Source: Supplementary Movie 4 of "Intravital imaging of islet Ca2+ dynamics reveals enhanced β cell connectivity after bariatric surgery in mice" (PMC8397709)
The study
The authors transplant pancreatic islets into the anterior chamber of the eye of obese mice on a high-fat, high-sucrose diet, and image the same islets repeatedly before and after vertical sleeve gastrectomy (VSG) or sham surgery, to test what surgery does to β-cell calcium activity.

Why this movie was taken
It is one of six example recordings of islet calcium. By file order and the text it is most likely the islet in a VSG-assigned mouse at week 0, the baseline recorded before surgery; one passage also cites this movie for week 4, so the time point is not certain. The donor islet is Ins1Cre:GCaMP6f: β cells express the calcium sensor (green, brighter when calcium rises). Single panel, spinning disk confocal, ×20, mouse under isoflurane, blood glucose about 12.5 mmol/L. Acquisition was 3 frames/s, but this file has only 79 frames, so its real frame interval is unsure. No clock or scale bar. The animal can move, and focus was adjusted by hand.

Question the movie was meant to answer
Does calcium change in the β cells of this islet, and if so where and how far across the imaged plane?

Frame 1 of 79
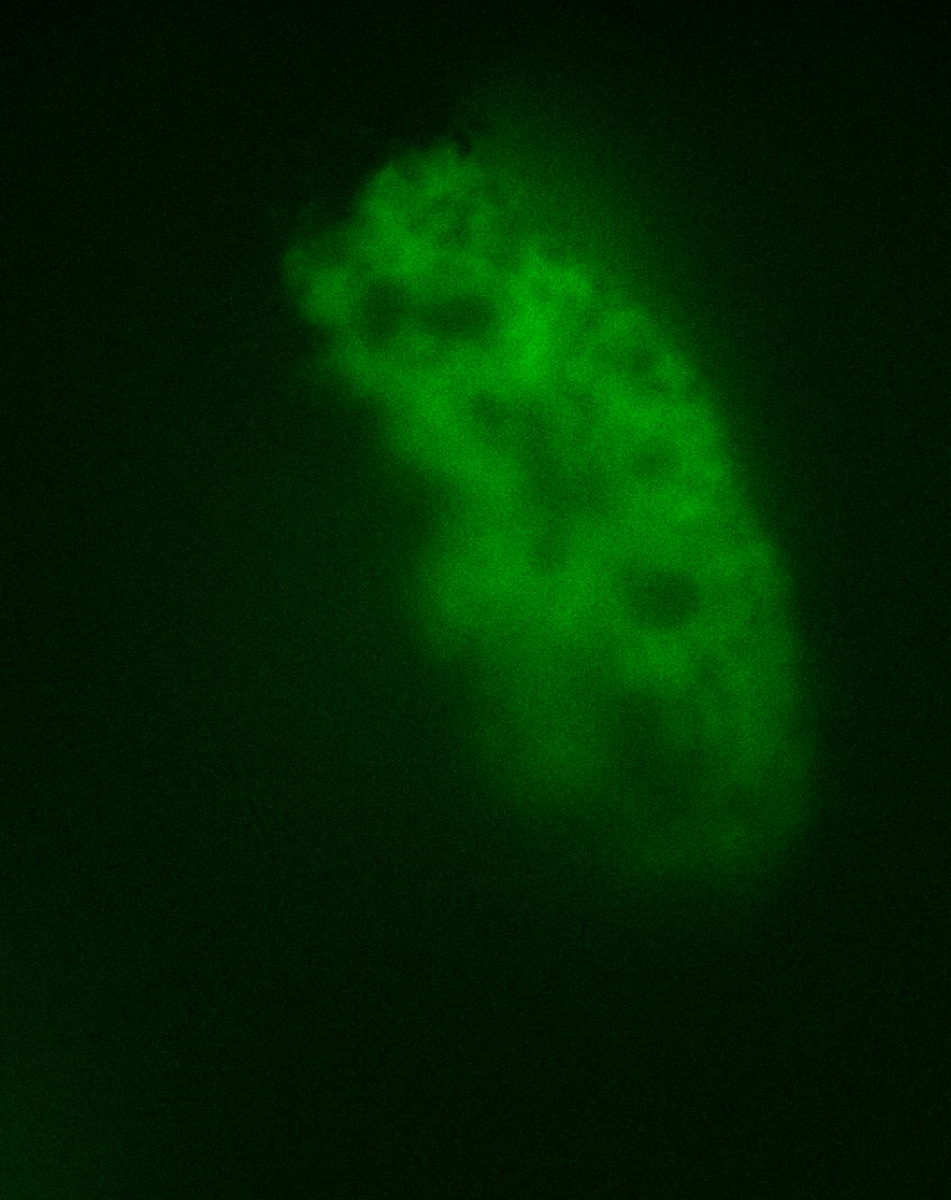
This is a pancreatic islet engrafted on the iris of an obese mouse, perfused by host blood and so exposed to the animal's own glucose. β cells take up glucose and metabolise it. The rising ATP/ADP ratio closes K-ATP channels, the membrane depolarises, and calcium enters through voltage-gated channels to trigger insulin release. Gap junctions of connexin 36 couple neighbouring β cells, so in healthy islets calcium rises tend to spread as waves or pulse nearly in unison; in other work, obesity and glucose overload weaken that coordination. The recording asks whether this islet, probably before surgery, still does this at about 12.5 mmol/L, a glucose level that should normally stimulate it.

β cells fill most of the elongated islet, since GCaMP6f signal is nearly continuous across the plane. The rounded and elongated gaps are probably capillaries in cross-section or cells without the sensor, such as α or δ cells; small dim spots may be nuclei, which often exclude GCaMP. Signal is moderate and fairly even, with no sharply bright cell or cluster standing out. The far, blurred end is dimmer, probably because it lies out of focus. One frame cannot separate resting calcium from a sustained plateau, because brightness also depends on sensor expression and depth.

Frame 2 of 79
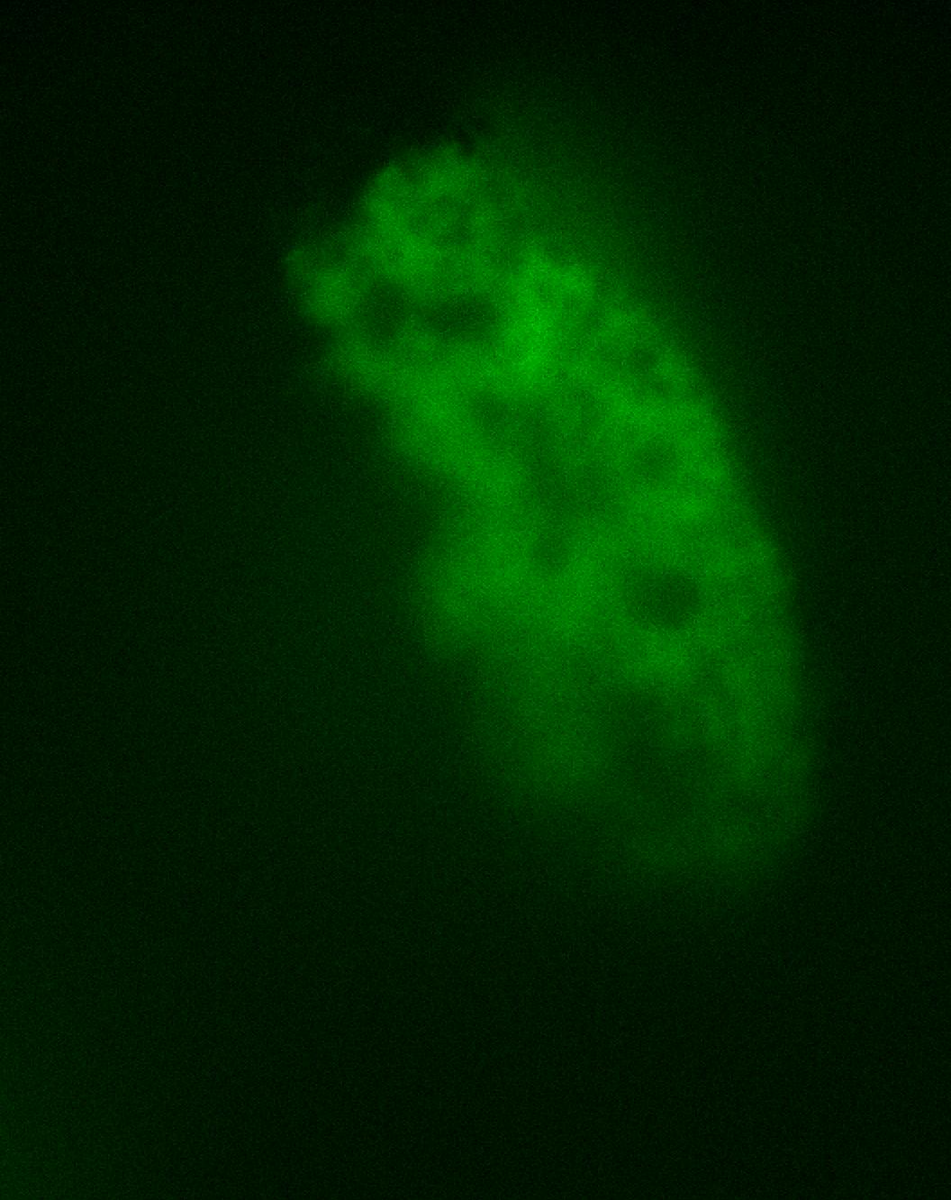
The β cells hold their calcium steady over this single step: no cell or group brightens or dims beyond frame-to-frame noise, and no wavefront enters the plane. The same patches stay relatively bright, including the band of β cells beside the elongated gap. That persistence fits lasting differences in sensor expression, depth or standing calcium better than a passing spike, although one interval is too short to decide. The gaps also keep their shape and place, as expected for vessels or cells lacking the sensor, and the islet barely shifts, so movement is not hiding a large change.

The quiet does not mean the islet is unresponsive to glucose. In other work, β-cell calcium oscillations last from seconds to minutes, so the cells could be between pulses or on a shared plateau. The two frames cannot tell these apart.

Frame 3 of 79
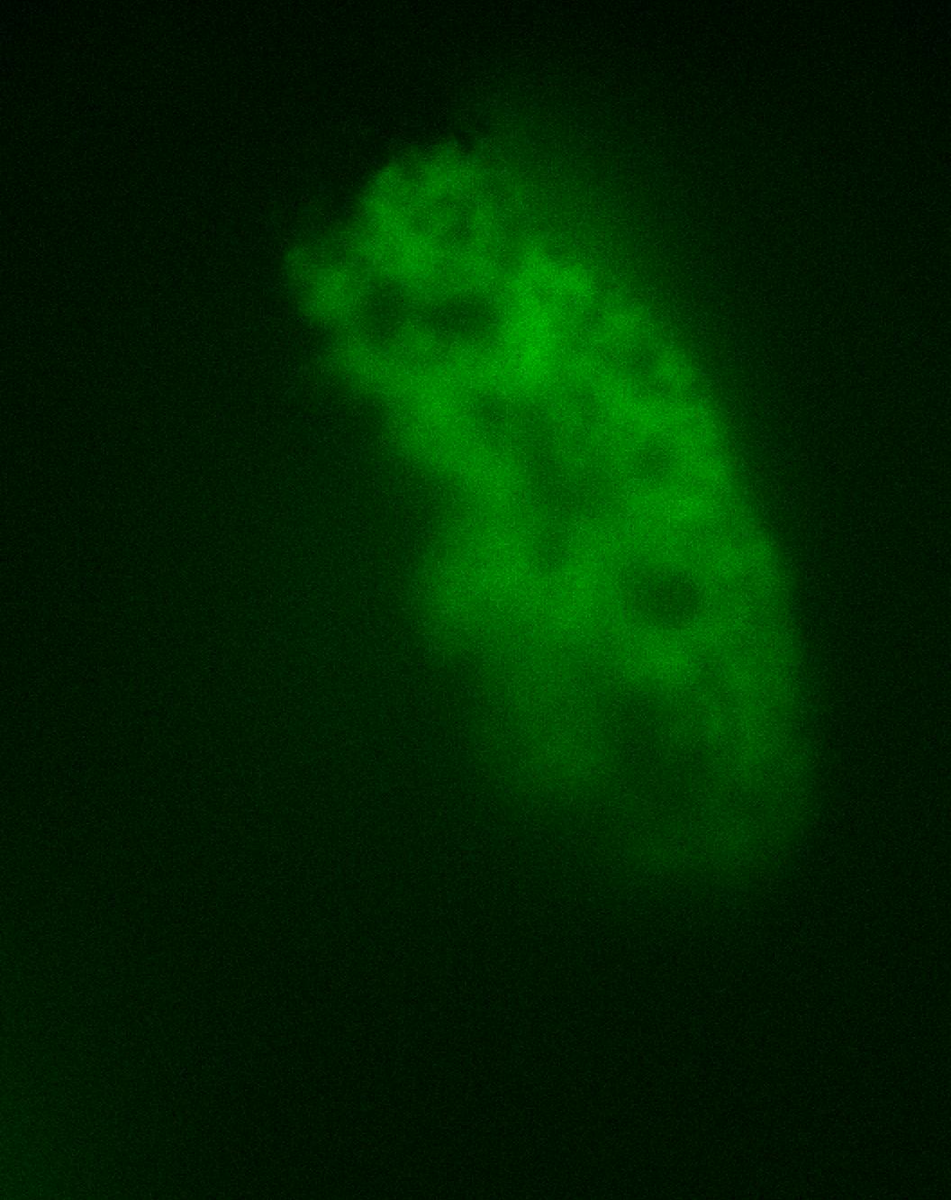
The β cells again show no calcium change beyond noise: the band beside the elongated gap stays the brightest patch, its neighbours keep the same relative signal, and no cell or wavefront rises anywhere in the plane. Slight differences in how crisply some gap borders appear affect cells and gaps alike, so they are better explained by a small shift in focus or tissue position than by calcium.

Three matching frames make a fast, cell-by-cell flicker less likely over this short stretch, since GCaMP6f rises within a fraction of a second when voltage-gated channels open and would probably have shown strong, unsynchronised spikes. A slow, shared state still fits, either a silent phase with K-ATP channels holding the membrane polarised or a plateau with calcium entry balanced by pumping. Only a later rise or fall can separate these.

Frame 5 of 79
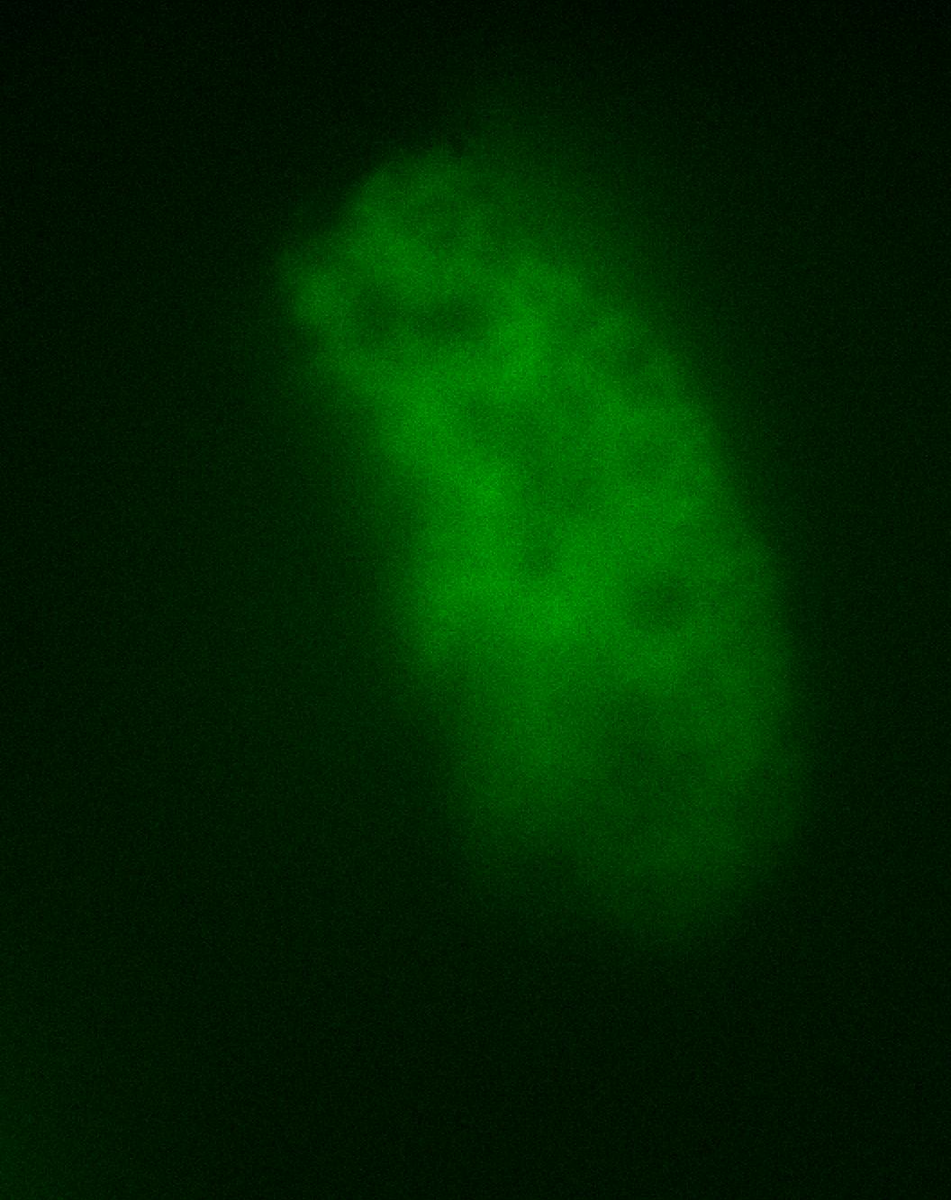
The islet has moved relative to the focal plane, so the plane now cuts through a different depth of β cells, and no calcium event can be claimed from this step. The β cells and gaps matched their earlier pattern through frame 4. Within the next single frame, the round gap and the elongated gap lost contrast together, the islet outline softened, and the far end spread outward. Calcium entry would brighten β cells without blurring the sensor-free gaps. A breath under isoflurane or a manual refocus probably caused the shift.

The β cells along the concave middle flank now look brighter, while the band beside the elongated gap and the near end look dimmer. This redistribution fits a change of depth, with signal gathered from other cell layers. A modest regional calcium rise could be hidden beneath it, and would be supported only if the flank stayed bright once the gaps sharpened again. The choice between a silent phase and a plateau remains open.

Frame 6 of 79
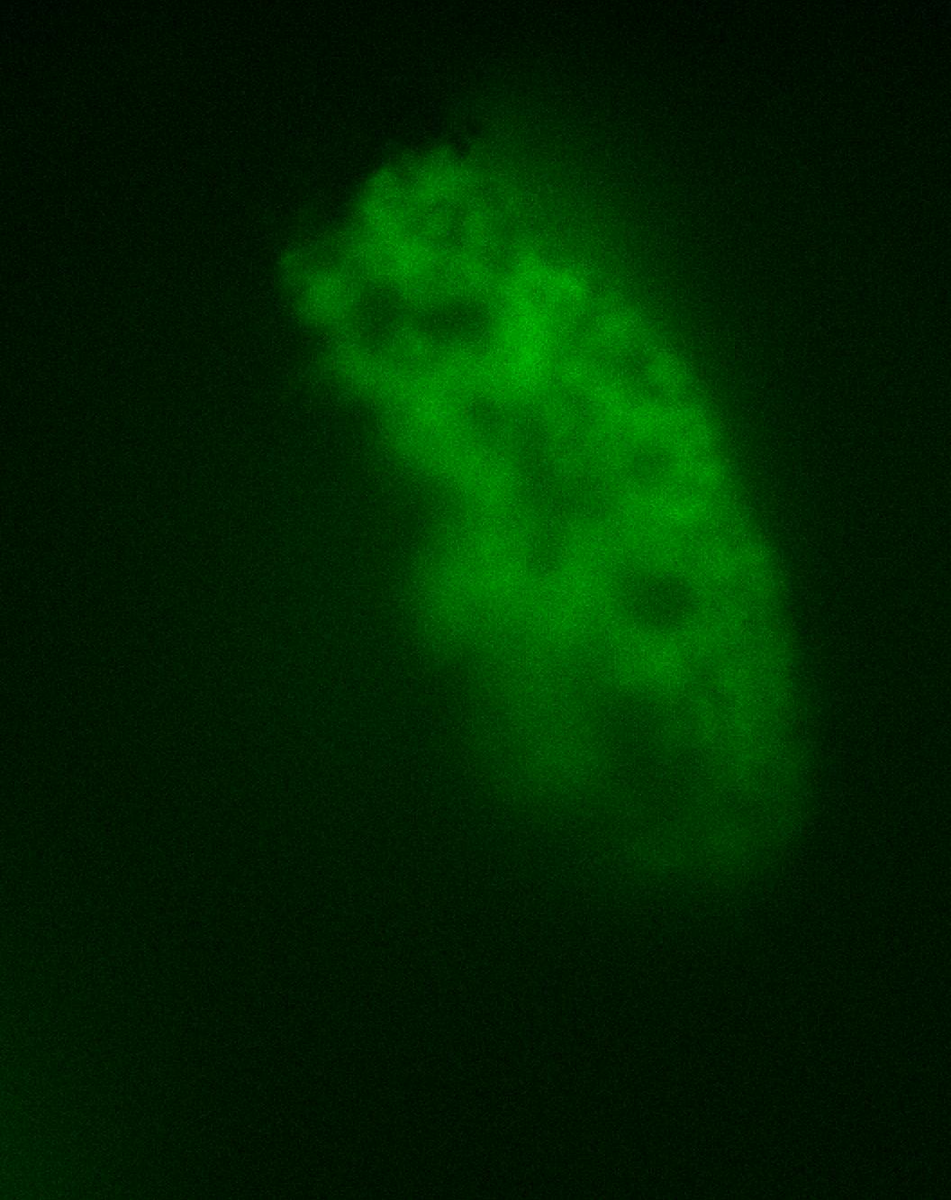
The islet has returned to about its earlier focal depth, and its β cells show the same calcium pattern as before the excursion, so that step was displacement rather than calcium entry. The round and elongated gaps, which carry no sensor, have sharpened along with the β cell borders. The band beside the elongated gap is again the brightest patch, and the concave middle flank has lost its lead. A regional calcium rise should have kept the flank bright once the gaps cleared, so the test set in the last note goes against one, though a very brief, small transient cannot be excluded.

Leaving and returning within a couple of frames fits a breath under isoflurane better than a lasting manual refocus. The β cells along the convex edge look brighter than in the blurred frame, but they sharpened together with the gaps, so this is recovered contrast. Silent phase or shared plateau remains undecided.

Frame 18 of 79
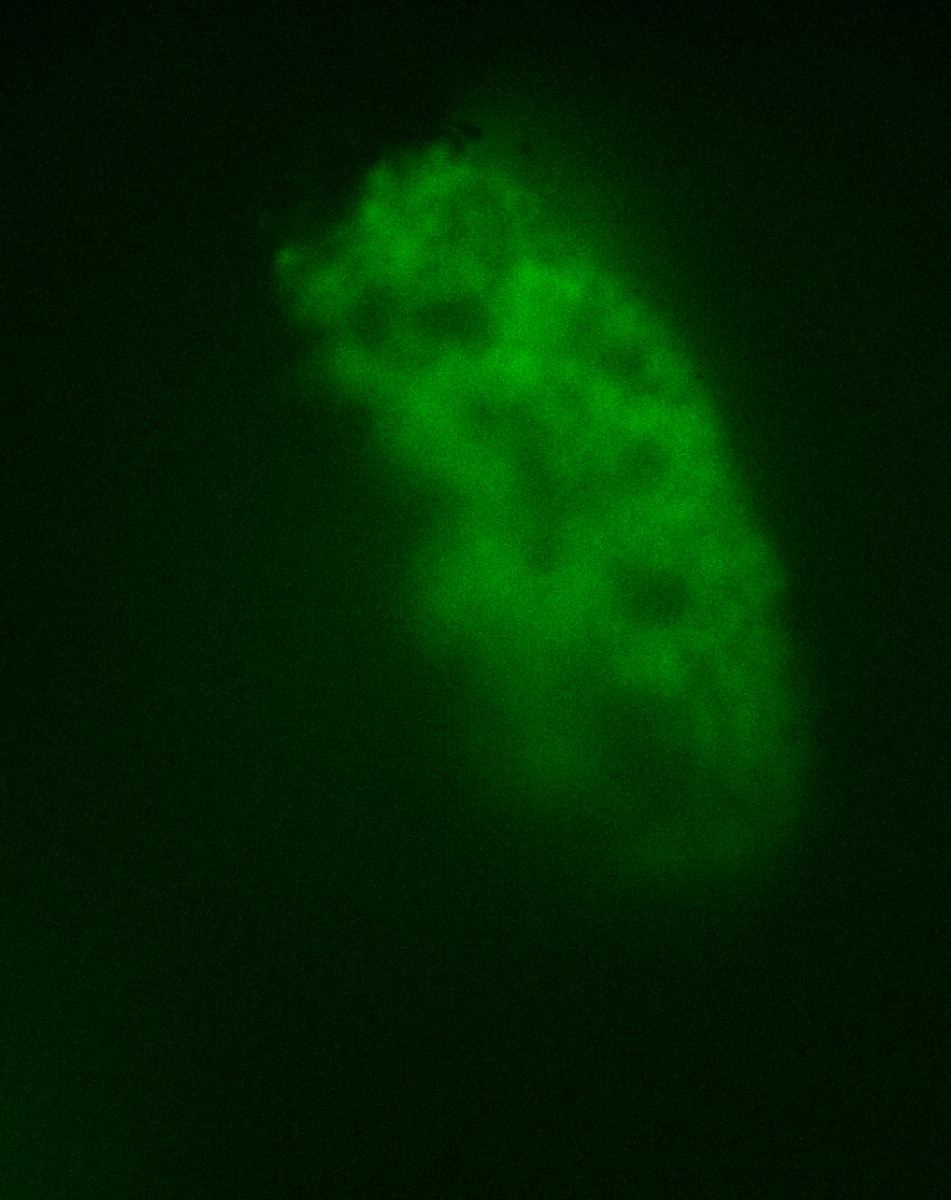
The β cells keep the same calcium pattern across these twelve frames. The band beside the elongated gap is still the brightest patch, the far end is still the dimmest, and no cell, cluster or wavefront has risen and stayed up. At frame 10, and more mildly at frame 16, the β cells and sensor-free gaps blur together, then sharpen within one frame. With the excursion at frame 5, that makes three at an even spacing of five to six frames, a rhythm that fits breathing under isoflurane much better than manual refocusing.

The near end now looks crisper and the small gaps along the convex edge have slightly altered outlines, so the plane probably settled at a marginally different depth.

Because the pattern returns after each excursion, a regional wave that outlasted a breath is unlikely here. If the file kept 3 frames/s, this covers only about 4 s, short against slow β-cell oscillations. The cells could still share a silent phase, with K-ATP channels open, or a plateau of balanced calcium entry and removal.

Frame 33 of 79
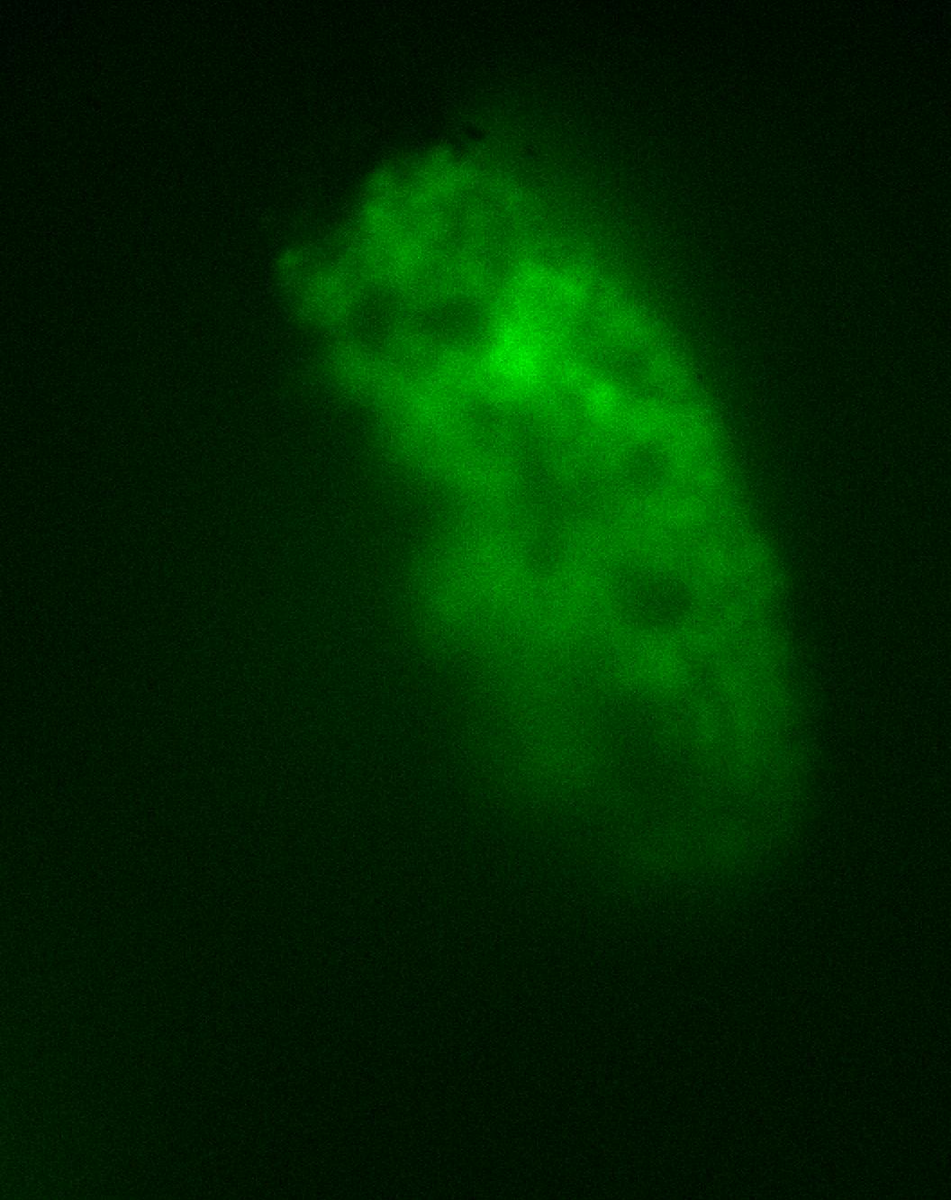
A small group of β cells has now raised its calcium, the first convincing activity in this islet. A cluster at the inner end of the elongated gap and a smaller, roughly cell-sized spot toward the convex edge are still at rest at frame 22 and both up at frame 23, so neither visibly leads. They climb to about 60% above their resting signal by frame 31, and the cells between and around them rise more weakly. By frame 33 the surrounding gaps are sharp again after a breath-like blur, yet both foci are dimmer though still above their earlier level, so calcium is probably falling as entry slows and pumps clear it.

The shared onset and decline, with weaker signal in the cells between, fit connexin 36 coupling, though a shared input or a source below the plane could do the same. The band beyond the cluster also rises, by roughly a tenth, but the middle flank and far end do not join. The event takes in at most about a fifth of the islet area here, some of it probably scattered light. The responding cells had room to rise, which argues against a saturated plateau there; the state of the remaining cells is still open.

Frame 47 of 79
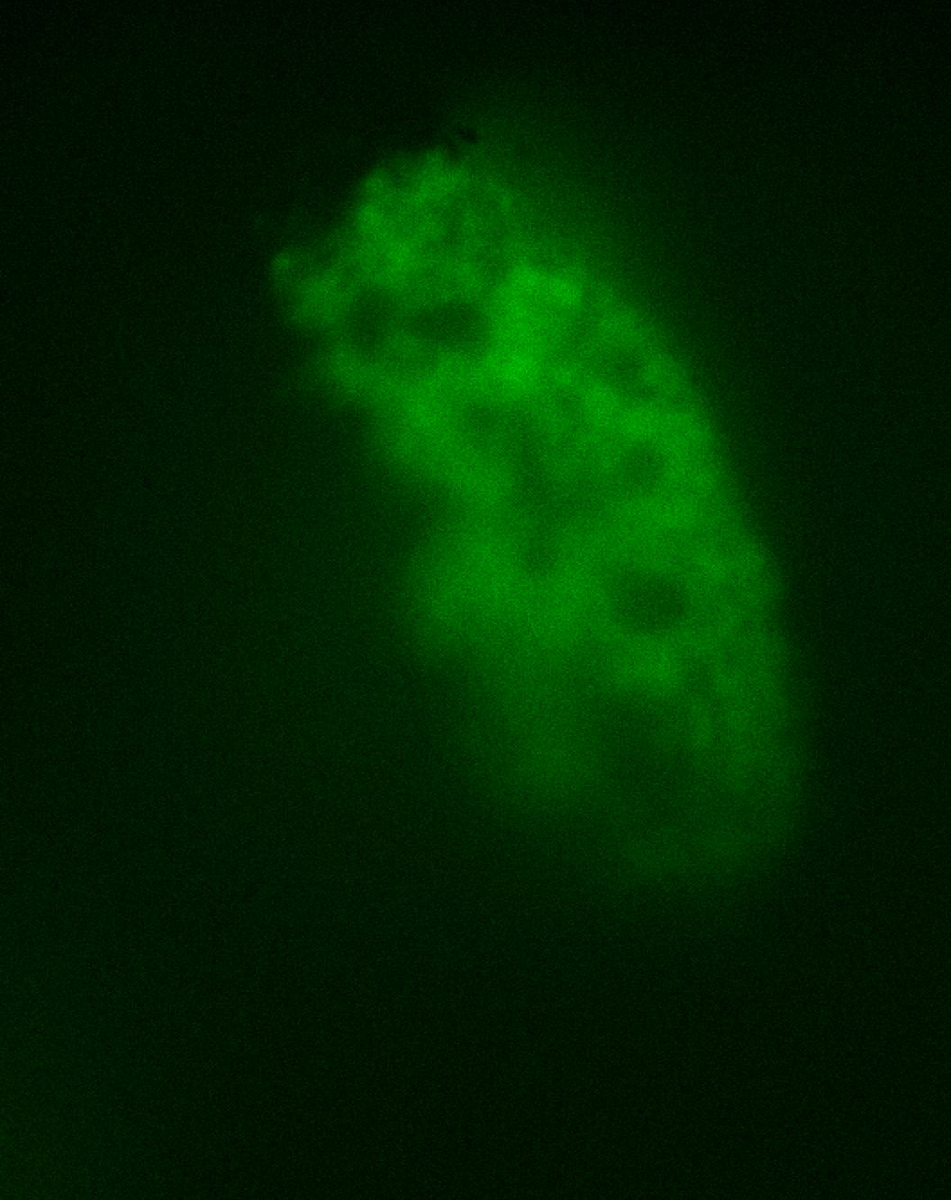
The small group of active β cells has finished its calcium transient and returned to about the level of its neighbours. By frame 42 the cluster at the inner end of the elongated gap had merged back into the brighter band, and the spot toward the convex edge no longer stood out. Both stay low through frame 47, on either side of another breath-like blur. The gaps are about as sharp as at frame 33 and the surrounding cells hold their signal, so lost focus or bleaching does not explain this local fall. Probably the cells repolarised, voltage-gated channels closed, and pumps moved calcium into the ER and out of the cell.

No rise appears in the middle flank or far end as the foci fade, so the event stayed local in this plane instead of seeding a wave. Weak coupling or less excitable neighbours could each confine it. The neighbours' own state, silent or plateau, is still unresolved.

